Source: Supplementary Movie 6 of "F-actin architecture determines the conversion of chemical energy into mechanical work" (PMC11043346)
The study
The authors enclose purified actin and skeletal muscle myosin II in lipid-coated water-in-oil droplets (no cells), vary how the filaments are organised, and measure both network movement and ATP consumption.

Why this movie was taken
It compares actin crosslinkers. Four columns, labelled in the frames: without crosslinker, 1 µM fascin (bundles filaments with the same polarity), 1 µM fimbrin (bundles filaments of mixed polarity) and 0.7 µM α-actinin (a longer crosslinker). All have 6 µM actin and 50 nM myosin. Top row: actin red, myosin green (yellow where it overlaps actin). Bottom row: NADH fluorescence in white; a coupled enzyme assay uses up NADH as ATP is consumed, so dimming reports ATP use. Warming to room temperature starts polymerization and myosin activity. Clock 0 to 20 min over 21 frames, about 1 min apart. Scale bar 10 µm. Movie 5 has the same caption.

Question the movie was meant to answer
How do the actin network, the myosin and the NADH signal change over time with each crosslinker, and do the conditions differ?

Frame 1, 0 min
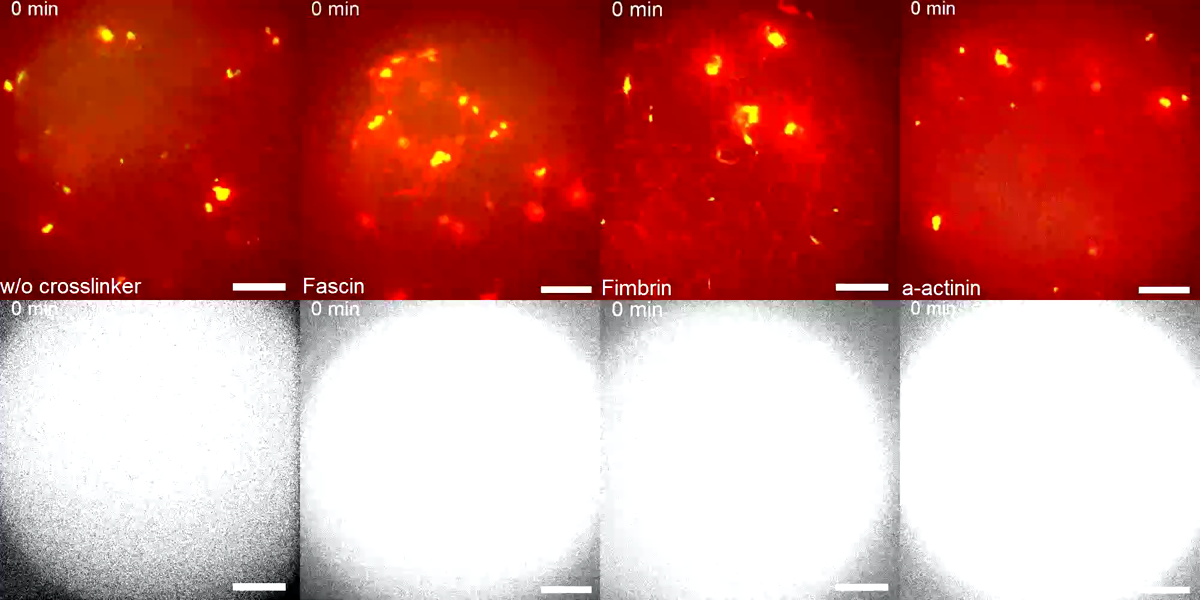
Each droplet is a cell-free contractile system in which actin polymerizes into filaments, and skeletal muscle myosin II, which assembles into bipolar, many-headed filaments, hydrolyses ATP as it pulls on them. Crosslinkers set how the filaments are arranged and how force spreads: fascin makes bundles of one polarity, on which myosin tends to travel; fimbrin makes mixed-polarity bundles, which myosin can slide against each other; α-actinin bridges filaments more loosely. In the usual coupled assay, each ADP is recycled to ATP at the cost of one NADH, so NADH loss counts ATP turnover while fuel stays available. The experiment asks whether architecture alone changes movement and energy use.

At 0 min the networks are only starting to form. Without crosslinker and with α-actinin, actin is mostly a diffuse haze, either monomer or filaments too thin to resolve. Fimbrin already has short curved strands, so some bundling has begun, and fascin has a loose group of actin-rich foci. Myosin sits in scattered clusters overlapping actin in every droplet, probably aggregated filaments already bound to actin. NADH is plentiful everywhere, but its display is saturated over most of the three crosslinked droplets and over about half of the grainier uncrosslinked one, so early consumption could be hidden in all four and their starting levels cannot be compared.

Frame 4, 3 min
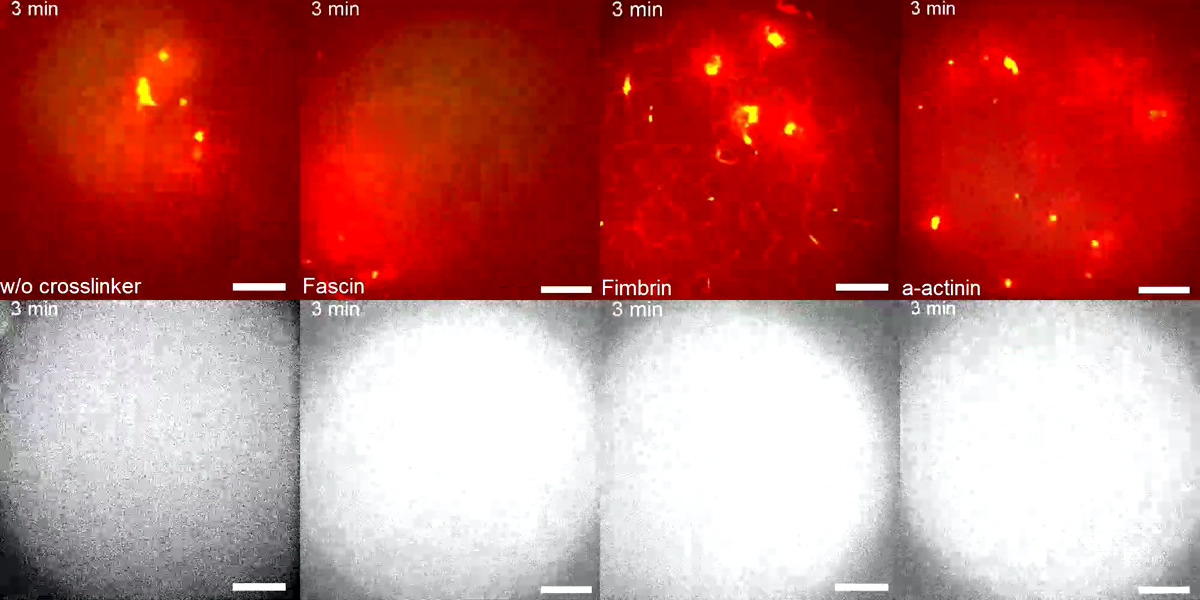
Myosin is now reorganising the weakly constrained networks, while the fimbrin network holds still. Without crosslinker, scattered actin–myosin clusters converge within minutes and some apparently merge, leaving one large elongated cluster and a few smaller ones; with nothing locking filaments together, myosin can probably slide and gather them freely. With fascin, the actin moves as a body toward one flank, its bright region shifting about 12 µm in the first 2 min and shrinking as it goes, so the network is contracting rather than dispersing. Most sharp myosin foci disappear from view on the way, probably because they leave the focal plane. In other reconstituted gels, myosin likewise rearranges fascin bundles after they form (PMC3388086).

Fimbrin's strands and foci keep their positions, suggesting that dense crosslinking resists or balances myosin's pull. α-Actinin is intermediate: some foci stay put while others shift, appear or blur.

NADH falls clearly without crosslinker and, at least around the saturated centres, in the other three. So ATP turnover probably continues even in the static fimbrin network, though bleaching could contribute and saturation prevents ranking the rates.

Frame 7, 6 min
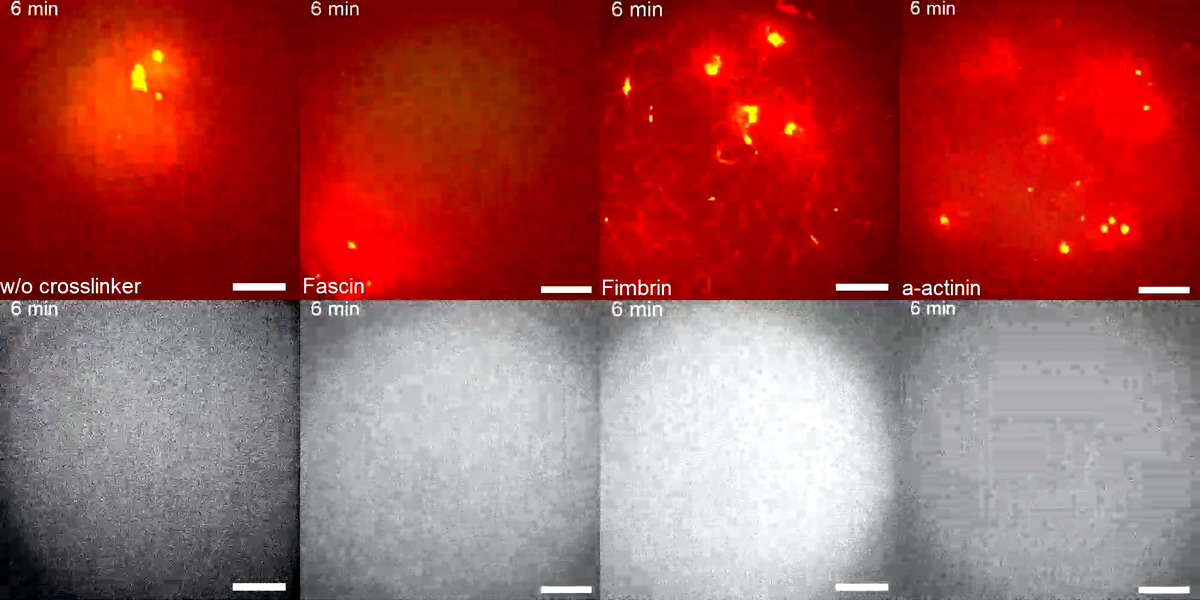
Without crosslinker, actomyosin keeps contracting: the outlying clusters are drawn in or lost from view by about 4 min, and the surrounding actin–myosin haze shrinks into a compact mass that is nearly stationary from 5 to 6 min. The fascin network finishes its large-scale contraction by about 5 min, with actin gathered around one persistent myosin focus near the droplet's edge. α-Actinin's foci still shift, appear and fade from minute to minute. Several group locally and actin brightens along one flank, but most of the actin still fills the droplet, probably because looser links have so far let force act only over short distances. Fimbrin's strands and foci stay fixed.

NADH falls steeply with α-actinin, and at similar displayed rates with fascin and without crosslinker. With fimbrin its centre leaves saturation only around 6 min and stays brightest, so its myosin is probably still hydrolysing ATP under balanced tension, without net movement. Because saturation hid its earlier level, a slower rate is not yet established.

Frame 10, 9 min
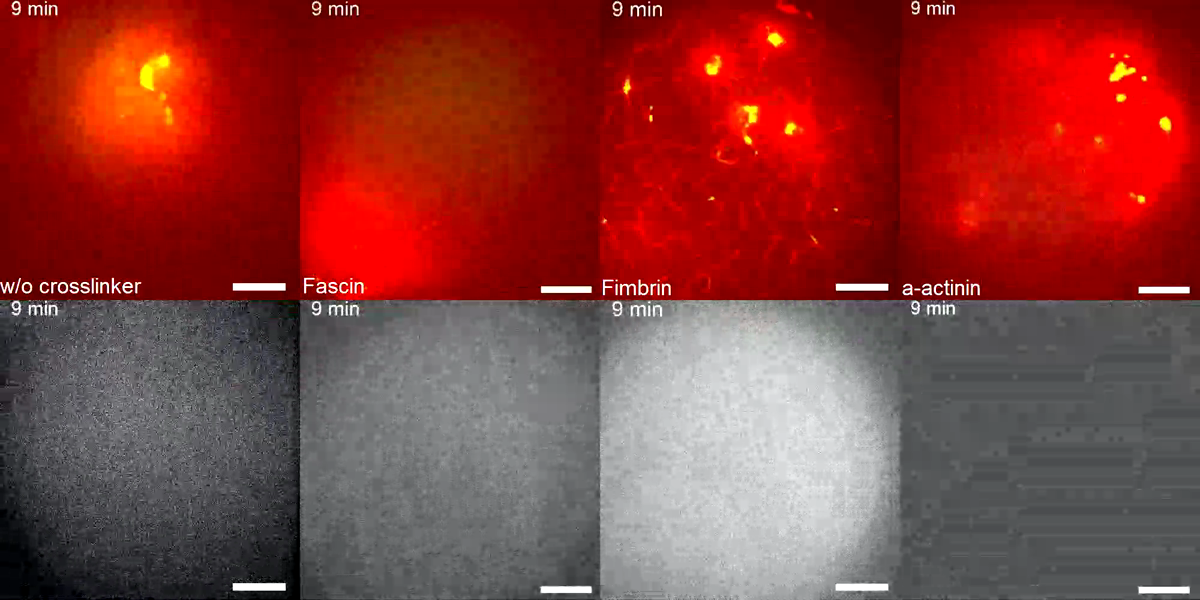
The α-actinin network now contracts as a whole. Its scattered foci on the far side fade or leave the focal plane, while actin gathers against one flank and myosin-rich clusters sharpen and group there from 8 to 9 min. Local contractions have probably linked up across the droplet, though some network drift or rotation could add to it.

Without crosslinker, the largest two myosin clusters close the gap between them and touch by 7 min, forming one curved, two-lobed body by 9 min, so myosin is still gathering locally inside a mass that has almost stopped moving; overlap in depth could mimic fusion. The surrounding haze tightens slightly. Fascin's actin stays gathered at the edge as its last sharp myosin focus fades, probably out of focus. Fimbrin's strands and foci remain locked in place.

NADH keeps falling in every droplet. With α-actinin it becomes nearly indistinguishable from its surroundings by 9 min, suggesting near-depletion; beyond that point the assay cannot report ATP use, even if myosin is still active. Fimbrin's NADH, now unsaturated, falls about half as fast on the display as fascin's, so its immobile myosin probably does consume ATP, perhaps more slowly, if display scales are comparable.

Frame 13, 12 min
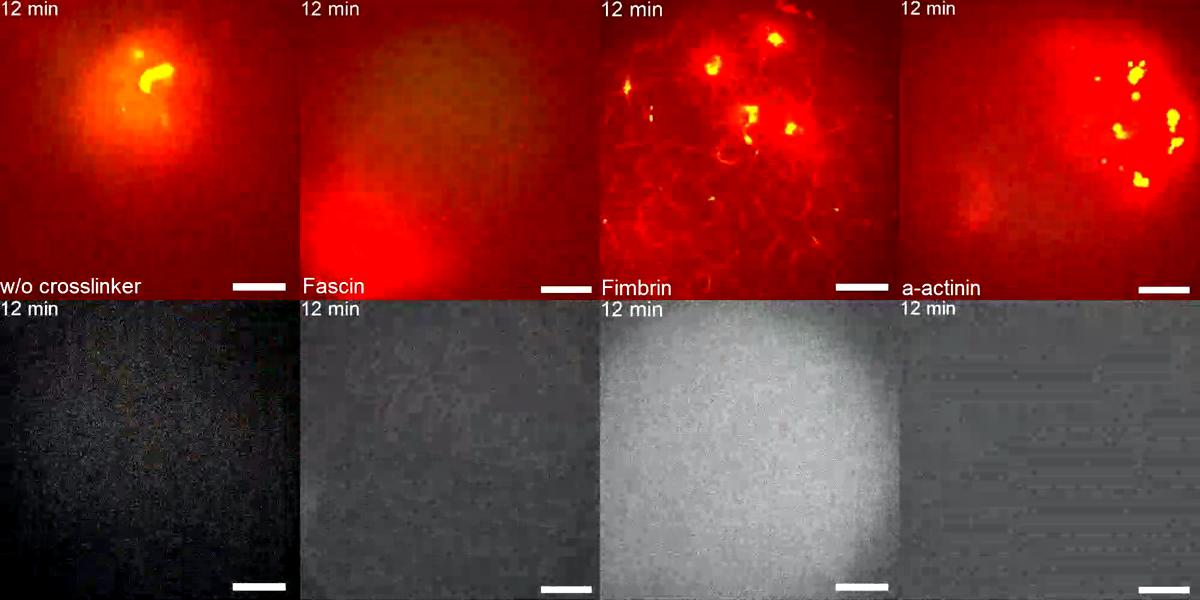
The α-actinin network is still remodelling after its NADH readout has run out. Between 9 and 12 min, inner myosin-rich foci move toward the cluster group at the flank, brighten and sharpen, while actin stays concentrated there. If this is active contraction rather than drift or refocusing, myosin still has ATP. That is plausible because NADH only reports turnover, and ATP can be regenerated after the NADH is gone.

Myosin in the other droplets keeps consuming ATP with little net movement. Without crosslinker, the compact mass only reshapes, its main cluster turning and thickening, yet NADH falls close to background. Fascin's gathered actin barely changes while its NADH fades almost to a flat background by 12 min. Energy use therefore probably continues after large-scale contraction ends.

Fimbrin's strands and foci remain fixed, and its NADH dims steadily but stays clearly above its surroundings. Now that it is largely unsaturated, this supports slower ATP turnover in the locked network, although differences in starting level, droplet size, display scaling and bleaching still prevent a quantitative ranking.

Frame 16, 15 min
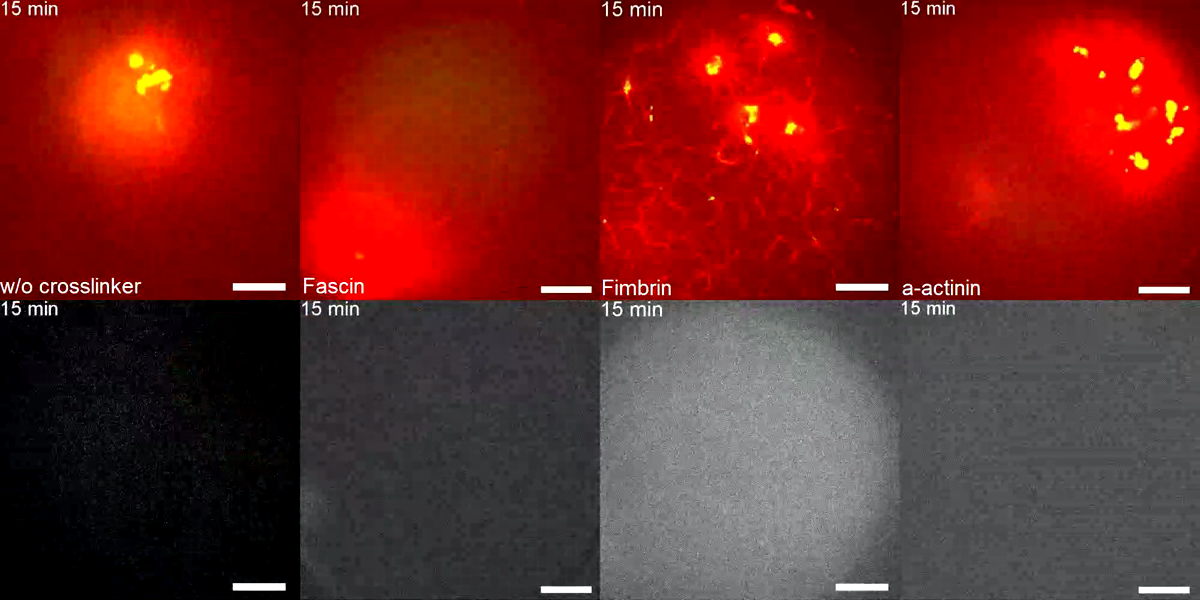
The α-actinin network is still condensing although its NADH signal is flat. Actin draws into a more sharply bounded mass at the flank and the faint patch on the far side fades. Myosin-rich clusters thicken, and a new one appears at the upper margin by 13 min. Myosin therefore probably still has ATP, though slow rotation could carry clusters into focus.

Without crosslinker, the actomyosin haze tightens slightly, and a second myosin cluster sharpens and enlarges beside the main one, through refocusing or local gathering. NADH there is almost gone by 15 min, so this readout is also nearly exhausted. In fascin, a small focus emerges within the gathered actin at 14–15 min, supporting the idea that its foci had left the focal plane. Its NADH has been flat since about 13–14 min.

Fimbrin's strands and foci still do not move, but more thin strands stand out between the existing ones, so actin is probably still being added to or bundled within the locked network. Its NADH keeps dimming gradually and remains well above its surroundings. That fits slow, continuing ATP turnover under balanced tension, with a possible contribution from bleaching.

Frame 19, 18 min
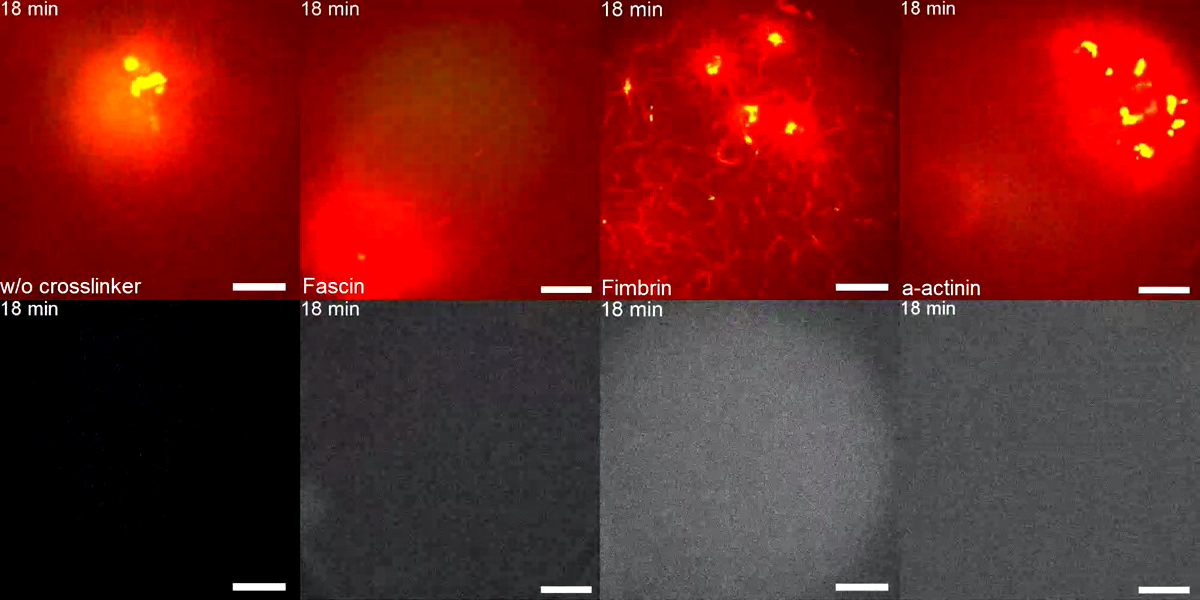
Myosin in the locked fimbrin network is probably still using ATP without moving the network. Its strands and foci keep their positions, yet NADH falls by a similar amount each minute, and at 18 min the droplet is still clearly brighter than outside. Myosin heads probably keep cycling against bundles that cannot slide. A steady fall in a droplet that outlasts the others fits slower turnover that has not yet run out of NADH, though its unknown starting level and bleaching remain caveats.

The α-actinin network continues to condense slowly. Its actin mass becomes more sharply bounded, and the lower myosin clusters move inward more than the upper ones shift. That favours some contraction, but most clusters also shift the same way, so drift or rotation contributes.

Without crosslinker, actomyosin has nearly stopped rearranging, and its NADH is undetectable by about 17 min. Fascin's gathered actin and small focus stay in place, with NADH flat. In these three droplets, the assay can no longer show whether myosin is active.

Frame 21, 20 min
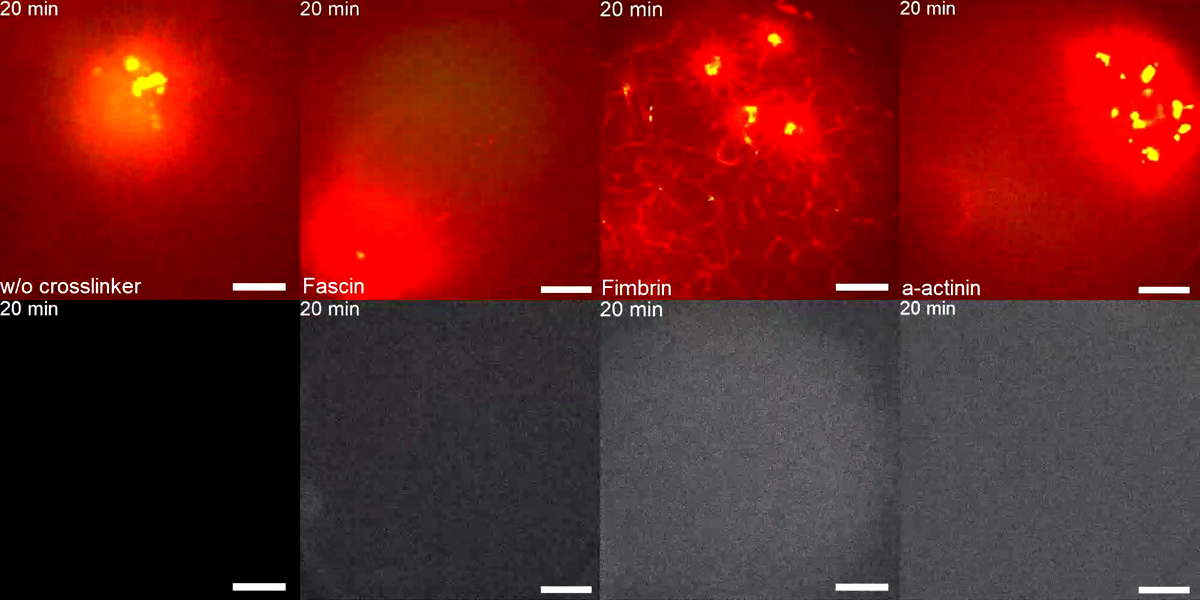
Fimbrin's locked network ends the movie with NADH still left. Its droplet dims at 19 and 20 min at the same steady pace, but remains brighter than its surroundings with no sign of levelling off, while strands and foci stay put. Energy use therefore probably does not require visible contraction: myosin heads may cycle against bundles that resist sliding, though bleaching may add to the dimming.

Most of the α-actinin clusters' movement is one shared step of about 1–2 µm between 18 and 19 min, which looks like drift or rotation. The upper clusters also move further than the lower ones, narrowing the gap between them from about 23 to 21 µm, and the actin mass's inner edge retreats toward the flank, so slow contraction probably continues underneath. Without crosslinker and with fascin, the gathered actomyosin is essentially static.

NADH flattened first with α-actinin (about 9 min), then fascin (13–14) and no crosslinker (16–17), while fimbrin had not levelled off by 20. Architecture thus probably affects both movement and ATP turnover, but single droplets with unknown starting levels and display scales cannot establish rates.

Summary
Myosin II filaments hydrolyse ATP as they pull on actin, and crosslinkers influence whether that pulling moves the network. NADH loss reports the ATP turnover. At 0 min, myosin sat in scattered clusters in every droplet, with short actin strands already present with fimbrin. Without crosslinker, the clusters converged within about 3 min into a compact mass, nearly stationary by 6 min, inside which the two largest clusters then joined by 7–9 min. With fascin, actin moved about 12 µm toward one flank in the first 2 min, was gathered at the droplet edge by 5 min and then barely moved. With α-actinin, myosin foci regrouped locally at first. Actin and clusters then collected at one flank from about 7–9 min and tightened slowly until 20 min, with some drift. Fimbrin's main strands and foci kept their positions throughout, while further thin strands appeared between them.

NADH fell in all droplets, flattening at about 9 min with α-actinin, 13–14 with fascin and 16–17 without crosslinker. With fimbrin it was still falling steadily, and still above its surroundings, at 20 min. In the authors' companion movie without myosin, NADH stayed near display saturation for 20 min and dimmed only slightly at the droplet rims, so bleaching probably explains a small part of the loss here. Myosin therefore probably keeps using ATP even where the network cannot slide.

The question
The movie answers partly. Network behaviour clearly differs between these droplets: the 0, 6 and 20 min frames show early gathering without crosslinker and with fascin, later condensation with α-actinin, and a fixed fimbrin network. NADH falls in all four, fastest to background with α-actinin and slowest with fimbrin, so movement and ATP use differ with crosslinker but do not simply track each other: the α-actinin network contracted later than the fascin one yet ran out of NADH sooner. Without crosslinker, NADH kept falling after large-scale contraction had ended. The companion movie of the same conditions repeats the locked fimbrin network, the early depletion with α-actinin and the late one with fimbrin, but there fascin and no crosslinker run out at about the same time, so their order here is not secure. Depletion times do not depend on display brightness, but they do assume equal starting NADH. Exact rates remain unresolved because of early saturation and one droplet per condition.

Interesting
Fimbrin's actin strands become more distinct and more numerous from 0 to 20 min, mostly after 12 min, while the foci stay put. They also multiply in the companion droplets with fimbrin, with and without myosin, so the growth probably reflects polymerization or bundling and does not need myosin. Fairly sure; refocusing or a dimmer haze could exaggerate it. Test: z-stacks measuring strand number and haze at several fimbrin concentrations.

α-Actinin's myosin clusters stay separate inside the condensed actin at 20 min, whereas fewer clusters remain without crosslinker. Crosslinks may hinder merging. Low confidence, because in the companion movie the α-actinin droplet ends with only two or three clusters in view. Test: titrate α-actinin and track clusters in three dimensions.

In fascin, a diffuse haze in the myosin channel fills much of the droplet after actin gathers at the edge (6–20 min). The companion fascin droplet shows the same haze in its actin-poor part. Some myosin may be unbound or left behind, which could alter how many heads use ATP. Low confidence; background or out-of-focus light could explain it. Test: unlabelled-myosin controls, z-stacks and photobleaching recovery.

